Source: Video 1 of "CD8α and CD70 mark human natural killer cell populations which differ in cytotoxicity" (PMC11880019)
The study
The authors compare human NK cells that differ in how well they kill cancer cells. NK cells from peripheral blood of healthy donors are expanded in IL-2, sorted by surface CD8α and CD70 into four subsets, and tested against target cell lines.

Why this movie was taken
It is one of four videos (1-4) of sorted NK cells mixed with 721.221 cells, a transformed human B cell line lacking class I MHC. The file has no caption; which subset it shows is not certain. Cells sit in Geltrex-coated wells with 2% Geltrex. Targets carry calcein green (green). NK cells carry calcein red-orange, apparently displayed in blue here. TO-PRO-3 in the medium fluoresces on binding DNA of dead cells; its display colour is not stated, probably red-orange. Widefield, 10x air objective, overlaid on what looks like a transmitted-light image; single cropped panel. Images were taken every 3 min for 5 h; this clip's printed clock runs from 0 to about 59 min. Scale bar probably 50 µm, as in the matching figure.

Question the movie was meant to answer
How do NK cells and target cells interact over time, and do any targets die, when and where?

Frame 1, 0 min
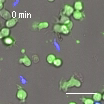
Human NK cells, expanded in IL-2, are searching among 721.221 B cells, which they can recognise without prior sensitisation. Because these targets lack class I MHC, they give little signal to the NK cell's main inhibitory receptors. In other work, contact with such a target lets activating receptors and LFA-1 build an immune synapse, and the NK cell then moves its granules there and releases perforin and granzymes, or engages death receptors. The movie tests how often these steps follow one another, and how fast. Calcein is held only by an intact membrane, so its loss reports leakage, while TO-PRO-3 entry reports a membrane already breached.

At the start, most targets look alive: they retain calcein, and many sit in clusters, as B-lymphoblastoid lines commonly do, some extending ruffles or blunt protrusions. Dimmer targets may simply have loaded less dye. A small, barely labelled body near the central B cell pair is probably an old dead cell or debris, since it is pale before any NK cell is seen near it. I see no clear TO-PRO-3 signal. The few NK cells are outnumbered. Three are elongated and apart from targets, a shape typical of crawling lymphocytes, though one still frame cannot show movement. A fourth abuts targets at the field's lower edge, but touching does not establish a synapse.

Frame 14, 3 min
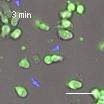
The NK cells are crawling, which a single still could not establish. The one near the lower-left target has travelled about 20 µm, roughly 7 µm/min if the bar is 50 µm and this is the same cell, and is now further from that target; any brief stop between the two images would be missed. Such speed fits amoeboid migration, driven by actin protrusion in front and actomyosin contraction behind. The central NK cell has hardly advanced but has shortened and broadened beside a target pair. It may be turning or beginning to probe, but a narrow gap seems to remain, so I would not call this a synapse. The NK cell at the lower edge is no longer visible, so its contact cannot be followed.

The B cells are motile too: their clusters rearrange, one cell of the central pair elongates, and the spread, ruffled target becomes compact. It also looks brighter, probably because the same calcein lies in a thicker cell. No target shows clear calcein loss or TO-PRO-3 entry, so these shape changes look like living movement, not death.

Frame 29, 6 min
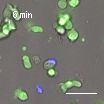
The central NK cell has engaged a target, and this may be the first hit. It crossed the gap, moving about 23 µm in 3 min, and now sits rounded over one edge of a B cell. Both cells of that pair were bright at 3 min. Now one is compact and bright, while the body under the NK cell is pale and granular, with almost no calcein. If it is the same target, its membrane probably began leaking within minutes of contact. That speed fits perforin pores better than death-receptor killing, which usually takes longer. No clear TO-PRO-3 signal accompanies the loss; dye may not yet have built up on the DNA. Because the pair was not followed between frames, a flattened or weakly loaded cell that moved in remains possible.

The lower NK cell crawls on alone, at about 4 µm/min, and the upper one is out of view. Targets without a visible NK partner keep their calcein while stretching and reshuffling, so movement alone does not explain so complete a loss. Some clustered cells look dimmer, but their identities are uncertain.

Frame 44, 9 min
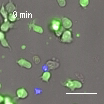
The central NK cell has shifted from one side of the pale B cell to the other, about 15 µm in 3 min, and now sits between it and the neighbouring calcein-bright target. It may be moving on to a second target, as serially killing NK cells do, but it still appears to touch both, so I cannot say that it has detached from the first.

The pale body strengthens the case for a first hit: it has almost no calcein left, looks flatter and more irregular, and has small rounded blebs at its edge. Blebs form where membrane separates from the cortical actin, which fits perforin and granzyme injury. TO-PRO-3 is still not evident, so nuclear staining lags or is too weak to see here.

The second target keeps its calcein. It looks less intense, but has also spread and put out small protrusions, so a thinner cell is more likely than a leak. The lower NK cell has slowed to about 1.5 µm/min and broadened, without contacting a target. Targets elsewhere stay labelled and motile.

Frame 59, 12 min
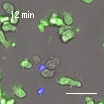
The same NK cell has apparently hit a second target, which makes serial killing the best reading. The B cell it touched at 9 min was calcein-bright; in its place now lies a granular, irregular cell with only a trace of calcein, still against the NK cell. Spreading cannot explain so complete a loss, so its membrane probably became leaky within 3 min. Its total calcein signal at 9 min had not fallen from 6 min, so the loss looks abrupt. Two losses about 6 min apart fit perforin again: in other work, IL-2-activated NK cells hit several 721.221 targets in turn and use up only part of their perforin and granzyme B [PMC1828617].

The first victim has rounded up, and one bleb has swollen into a large pale bulge, as expected when water enters through a damaged membrane. A faint tint inside it may be early TO-PRO-3, but is too weak to call.

The NK cell has shifted only about 5 µm and has not clearly detached. The lower NK cell still crawls slowly without a target, while B cells away from both keep their calcein and change shape.

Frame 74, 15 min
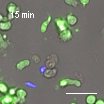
The two hit B cells are now swelling and deforming without a functioning membrane barrier, and the second follows the course of the first about one step behind. It has rounded and put out a pale bulge on the side away from the NK cell, with only a trace of calcein left. The first keeps its large bulge, and its body has a slightly stronger warm tint, which may be early TO-PRO-3 on DNA but is still too faint to call.

The killer has moved only about 3 µm and stays against the second victim, close to the first. In other work, NK cells often release a target only after its death has progressed, so it may not yet have disengaged, though it could simply be resting there.

The lower NK cell has returned to fast crawling: it elongated and covered about 20 µm, bringing it near the lower-left B cell cluster without visible contact. B cells elsewhere retain calcein while stretching and regrouping, so loss remains confined to targets the NK cell touched.

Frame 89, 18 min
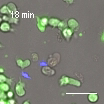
The killer NK cell is starting to move again, while a second NK cell closes on a fresh target. The killer has shifted about 9 µm and changed from compact to elongated, which suggests it is repolarising to crawl. Its body has pulled back from the second victim, but one end still meets the first, so full detachment is not shown.

The lower NK cell crawled about 17 µm away from the cluster, to just below a lone B cell. That target has folded into two lobes and points a thin process at the NK cell's tip. They may be touching, perhaps through a fine process, but the B cell keeps its calcein, so there is no sign of a hit. The folding could be its ordinary motility.

Both victims stay calcein-poor. The first has a slightly warmer, granular interior, which may be TO-PRO-3 slowly reaching DNA, though still weak; the second lacks this tint, as expected if it lags. The upper B cells regroup into a chain and remain labelled.

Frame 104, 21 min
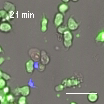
The killer NK cell has reached a possible third target without letting go of its victims. It moved about 12 µm and now presses against the formerly two-lobed B cell, which has become compact but keeps its calcein: contact, not yet a hit. Both calcein-poor victims have swung roughly a quarter turn around it, displaced 20-30 µm. The small, barely labelled body that had lain still nearby since the start has also been swept along, by about 19 µm, and now touches the killer. Dead cells cannot crawl, so these bodies are probably tethered to the NK cell and dragged as it turns. Adhesion such as LFA-1 could hold the victims, but a body it was not seen to attack suggests less specific sticking as well. The pulling back I saw at 18 min was therefore probably not detachment.

The first victim now has a clearer warm tint with a bright internal spot, making TO-PRO-3 on exposed DNA more convincing, roughly 15 min after its calcein loss.

The lower NK cell left the two-lobed target unharmed, crawled about 16 µm and now touches another calcein-bright B cell. Away from both, the elongated B cell near the scale bar has become knobbly and patchy. With calcein retained and no NK cell visible, this could be vigorous ruffling or early blebbing.

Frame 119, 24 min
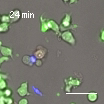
The killer NK cell has probably made its third hit. The B cell pressed against it at 21 min was calcein-bright; on that side there is now a rounded, smooth body with only a faint calcein remnant, so its membrane probably leaked within 3 min of the contact first seen. The second victim swung round is less likely, because that cell had already lost essentially all its calcein, and no bright target remains beside the NK cell. With earlier losses by 6 and 12 min, this fits one cell spending its granules in instalments. It keeps its own calcein, so it shows no sign of self-injury.

The older victims now overlap and cannot be told apart securely. One has a clear warm tint around bright spots, the strongest evidence yet for TO-PRO-3 on exposed DNA, lagging calcein loss. The small pale body carried along with them stays beside the NK cell.

The lower NK cell left its B cell still labelled, crawling about 15 µm in a stretched shape: contact alone does not kill. The knobbly B cell has shortened but retains calcein, and the upper B cells have regrouped, still labelled.

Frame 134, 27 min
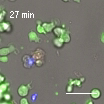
The third victim is now falling apart, which supports a third hit. The smooth, faintly labelled B cell beside the killer has lost its remaining calcein and become two pale, rounded lobes, probably large blebs swelling as water enters. It is repeating the earlier victims' course within about 3-6 min of its calcein loss. The NK cell has shifted only about 6 µm and overlaps it, so it is still attached and retains its own calcein.

The older remains are more granular, with the warm tint spread through them, as expected if TO-PRO-3 is reaching more exposed DNA. The third victim shows no tint yet, so staining again lags leakage.

The lower NK cell moved about 10 µm and shortened, without visible contact. A calcein-bright B cell now lies about 15 µm from the dead group, a potential next target. The knobbly B cell has resolved into bright lobes; apoptotic-type blebbing remains possible, but retained calcein argues against rupture.

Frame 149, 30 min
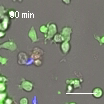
The killer NK cell is stretching between its victims rather than leaving them. Its body has shifted only 1-2 µm but has lengthened, with one end curving along the third victim and the other still against the older remains. This could be the start of crawling while adhesions hold it, which would slow its search for a fourth target.

The third victim's two lobes now read as one oval, granular ghost about 9 µm further out, without calcein. It has no clear TO-PRO-3 tint about 6 min after its loss, whereas the older remains keep theirs, so the lag holds. The small rounded body among them is most likely the pale body that was already there before the attack and was picked up when the killer turned, not a fragment of a victim.

A labelled B cell has elongated to within roughly 10 µm of the dead group, untouched. The lower NK cell has stretched and moved about 6 µm toward the field's edge, without visible contact. One upper-cluster B cell looks mottled and dimmer, but with no NK cell beside it and some calcein kept, I would not call it a hit. The knobbly B cell remains lobed and bright, so still no rupture.

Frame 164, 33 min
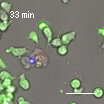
The killer NK cell has drawn itself back in among its victims instead of crawling off. It went from stretched to compact while moving only about 4 µm, so the stretching at 30 min was not a departure, and its adhesions probably still hold. Its calcein is concentrated in a bright centre, as expected of a thicker, rounded cell with an intact membrane.

Its victims keep breaking down: the older remains have spread, with the TO-PRO-3 tint slightly stronger and covering slightly more of them, while the third victim stays a calcein-free ghost with at most a trace of tint about 9 min after its loss. The small pale body picked up earlier is still held beside the killer.

A labelled B cell has crawled about 15 µm toward the group, and its processes reach the third victim's edge or nearly so. It shows no leak and may be the next target. The knobbly B cell now appears smooth and round with pale lobes attached, so if it is the same cell, its earlier lobing was probably reversible ruffling, not apoptosis. The lower NK cell has left view.

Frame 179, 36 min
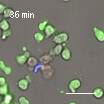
The killer NK cell is crawling again but has not shaken off its victims. It stretched into a bent rod and moved about 15 µm, and the dead bodies shifted and fanned out around it, so it is probably pulling them along by lasting adhesions.

The older remains have separated into two bodies, which fits two earlier victims and supports a count of three. One is now large, smooth and evenly tinted, as if its membrane had ballooned and TO-PRO-3-stained DNA were spreading through it; the other is more granular and weaker. The third victim is a round, calcein-free ghost with a paler lobe beside it, still with little tint about 12 min after its loss. The small pale body picked up at 21 min now overlaps the tinted victim at the NK cell's end; it was there before the attack, so it does not add to the count.

The approaching B cell has rounded against the ghost, with a paler lobe and a small labelled piece nearby. It keeps its calcein and the ghost lies between it and the killer, so this is not a fourth hit.

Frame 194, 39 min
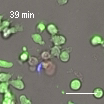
The killer NK cell has paused among its victims rather than pulling them further. It has shortened from a bent rod to a straight one, moved only about 3 µm and still meets the tinted body, so there is no detachment and no fourth hit.

The dead cells keep diverging in form. The largest remains swollen and evenly tinted, consistent with TO-PRO-3 binding spread-out DNA. The granular one has become rounder and shifted about 7 µm, probably carried passively. The third victim's ghost may have a faint warm centre about 15 min after calcein loss, too weak to call. The yellowish patch at the NK cell's end is probably the small pale body overlapping the tinted victim, and it has hardly moved since 36 min.

The B cell beside the ghost has contracted into a compact, much brighter sphere. Rounding probably concentrates its calcein in a thicker body; early injury could also round it, but its membrane evidently holds. B cells elsewhere stay labelled, and the one near the scale bar has become smooth and round, further supporting reversible shape change.

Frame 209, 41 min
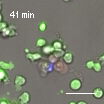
The killer NK cell is hauling its dead targets along again. It moved about 18 µm, and all three bodies moved the same way by roughly 12-17 µm, keeping their order around it: ghost behind, granular body at its tip, swollen TO-PRO-3-tinted body ahead. Dead cells cannot crawl, so this is strong evidence that they stay bound to it, probably by adhesion such as LFA-1. The small pale body, by contrast, stayed within about 2 µm of its place while the others passed, so the killer has now left it unbound; it only happens to lie against the arriving ghost.

This brings the killer toward new targets. The upper B cells have bunched against the granular body, which still lies between them and the NK cell's tip. The nearest, folded B cell is dim, but was already dim at 39 min, so I would not call a fourth hit.

The B cell that had rounded beside the ghost has stretched out again with its calcein retained, so its rounding looks reversible rather than injury. The granular victim now looks more evenly warm, consistent with further TO-PRO-3 staining.

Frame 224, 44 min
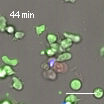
The killer NK cell may be losing its hold on one victim as it moves toward living targets. It shortened and advanced only about 7 µm, now largely covering what is probably the granular body, whose pale rim still shows around it. A pale, two-lobed dead body, most likely the third victim's ghost, lies about 13 µm further back, with a gap to the NK cell for the first time. The small pale body stayed where it was left, and the swollen, TO-PRO-3-tinted body hardly moved, so the group did not travel as one unit. The ghost now has a weak warm tint, perhaps TO-PRO-3 at last, unless it and the granular body swapped places.

A B cell has stretched to the killer's leading edge, possibly touching it. I count seven labelled cells around the upper cluster before and after, so there is no fourth hit; the dim, folded cell was probably just thin.

An NK cell has appeared at the lower edge against a labelled B cell, perhaps the one that left, without visible leakage.

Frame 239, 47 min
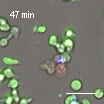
The killer NK cell has made broad contact with a new living target, and this may be the start of a fourth hit. It advanced about 15 µm and now overlaps the B cell that had stretched to its leading edge. That target has shortened and rounded, which should concentrate its calcein, yet it looks slightly dimmer, so an early leak is possible. It still holds clear calcein, so I call this contact, not a kill.

The NK cell is only partly free of its victims. The pale, granular body travelled with it, and the TO-PRO-3-tinted body, now rounder, still meets it from behind. The ghost lies against the small, stationary pale body, behind a gap, which supports its release from the killer. The upper B cells regrouped, and I can separate only six; overlap probably hides the seventh, since no new calcein-free body has appeared.

The lower NK cell has shifted around its B cell, which keeps its calcein, so still no hit there.

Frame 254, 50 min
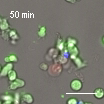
The killer NK cell may have made its fourth hit, on the B cell it overlapped at 47 min, but this is the least certain so far. A granular, rounded body with at most a trace of calcein now lies against the NK cell, with a smooth pale bulge beside it, as the earlier victims looked just after leaking. There is one more calcein-poor shape than before, and the labelled area of the upper cluster has fallen by about 15%, roughly one cell's worth. However, the granular body could be the older victim that travelled with the killer, and a labelled B cell stretched past the killer's front could be the contacted target escaping. If this was a hit, the killer still had lethal capacity about 26 min after the third loss was first seen.

The NK cell has become compact, keeps its calcein and moved about 12 µm into the living cluster, touching more labelled targets. A second pale, two-lobed body is probably an earlier victim carried along. The dead bodies have regrouped, so the ghost's release is less certain; only the small pale body clearly stayed behind. TO-PRO-3 tint remains strongest in the old swollen victim.

The lower NK cell's neighbours stay labelled. A granular, dim B cell at the far left, with no NK cell visible, may be deteriorating independently.

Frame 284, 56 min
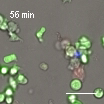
The killer NK cell has probably made another hit, the fifth if the loss at 50 min was real. At 53 min a rounded, calcein-bright B cell was pressed against it; by 56 min a similarly round, granular body with only a weak calcein remnant lies almost in that place, still touching the NK cell. It keeps more calcein than any of the older dead bodies, so it is newly injured rather than an old victim swung round, and it probably leaked within 3 min. Other B cells reshuffled, so which target was lost is uncertain, but there is now one more calcein-poor body, and the pale two-lobed remains are still separately visible.

The NK cell advanced about 9 µm per step, retaining its calcein and touching more labelled cells. Its TO-PRO-3-tinted victim hardly moved at first, then shifted about 40 µm, changing from a smooth balloon to a crumpled, streaky body. It was probably dragged or swung by adhesions, and its swollen membrane may have collapsed. The two-lobed remains show at most a faint tint.

The lower NK cell has left view, and the B cells there remain labelled. The dim far-left cells still lack a visible NK partner.

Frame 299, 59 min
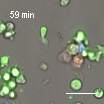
The killer NK cell still holds its dead targets while pressing among living ones, with no further hit evident. It elongated and moved about 12 µm, keeping its calcein. At least two labelled B cells touch it without clear leakage, while others spread away from the cluster. The newest victim stays against it, rounder, with its weak calcein not reduced further. The first victims had lost nearly all theirs by this stage, so its membrane may be leaking slowly; in other work NK-hit targets show either near-instant calcein loss or a partial drop followed by slow leakage [PMC2980494].

The two-lobed remains swung about 20 µm around the killer and look warmer. A compact body with bright internal spots now carries the main TO-PRO-3 signal, no stronger at its peak than the swollen victim's was at 53 min and similar in total to the crumpled body's at 56 min. It is therefore most simply the old tinted victim drawn inward, perhaps overlapping the granular victim, since one calcein-poor body is no longer separate. Faint streaks behind it are probably debris.

One far-left B cell has contracted and brightened, so its earlier dimness was probably thinness, not deterioration. Another NK cell is just entering at the lower-left edge. Within this hour, one NK cell probably hit four or five targets, each losing calcein at contact, but strong DNA staining has built up in only one of the bodies.

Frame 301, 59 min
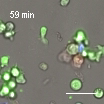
The system shows no change here: the clock still reads 59 min and every cell keeps the same place and shape, so this is a held final image. The killer's stillness therefore does not mean that it has paused or finished, and continued contact with labelled B cells cannot be counted as longer survival.

The newest victim still shows a weak calcein remnant without a clear TO-PRO-3 tint, and the swapping of positions among the dead bodies leaves some identities uncertain. What holds is that the clearest calcein losses came within minutes of NK contact, and that clear DNA staining, where it appeared, followed later. That order fits early membrane injury, probably by perforin, although no granule release was imaged.

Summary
NK cells search by crawling, then injure B cells they contact. In other work, targets lacking class I MHC weakly engage inhibitory receptors, so activating receptors can drive perforin and granzyme release. Here, one NK cell reached a B cell pair by 6 min, and both cells lost calcein by 12 min. They blebbed and swelled, and one took up TO-PRO-3, convincing from about 21 min and strengthening until about 53 min. A third B cell leaked by 24 min; after a long gap another may have leaked by 50 min and one more probably did by 56 min. The killer kept its own calcein and dragged dead bodies with it, most clearly at 41 min. A small pale body present from the start, probably old debris or a dead cell, was also swept along from 21 min and left behind after 36 min; it is not a victim. Other NK cells approached or touched targets without visible harm, and most B cells kept calcein while changing shape.

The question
NK cells crawl to targets, and one kills repeatedly, with calcein loss appearing within about 3 min of observed contact. The movie answers this partly. The first two losses are the clearest (both intact at 3 min, one pale at 6 min, both at 12 and 15 min). The third is well supported, because a calcein remnant marked the new victim at 24 min and three large dead bodies separated at 36 min. The loss at 56 min is probable and only partial. The one at 50 min is weakest, since an older dead body could have been mistaken for it. Deaths occur against the killer, first at the central pair and later in the upper cluster. Four or five is my best count; overlap leaves only three large dead bodies separable at 59 min. TO-PRO-3 is strong in only one victim, with a weak tint in others. The subset, the mechanism and outcomes beyond 59 min remain unknown.

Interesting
1. Dead targets stay attached to the killer (41, 44, 59 min). Failed release could slow its search, although it still reached new targets. In two of the study's companion movies an NK cell also remains among several dead targets, so this is not a quirk of one cell. I am confident of the dragging but not its cause: LFA-1, sticky DNA or Geltrex. The brief pick-up of a body it was not seen to attack suggests that not all the sticking needs a killing synapse. Test LFA-1 blockade, DNase and different matrices; caspase inhibition, reported to prolong NK contact [PMC6122987], would test whether death signals promote release.

2. NK cells differ in outcome after contact. One leaves apparently touched B cells labelled (21-24 min) while another kills repeatedly. This could reflect granule content, receptor signalling or target resistance. My confidence is moderate, since contacts were few and brief. Test by tracking many cells with calcium and CD107a reporters, then staining perforin.

3. Calcein loss precedes convincing TO-PRO-3 signal by about 15 min in the first victim, and the stain then builds for about half an hour. Other victims stain weakly or not at all within the hour, and the last keeps some calcein. Early leakage may precede DNA exposure, the injury may vary, or detection may simply lag: in one companion movie the tint appears about 6 min after calcein loss. The order is fairly secure, the interpretation weak. Test with faster imaging, size-graded dyes and perforin-deficient NK cells.

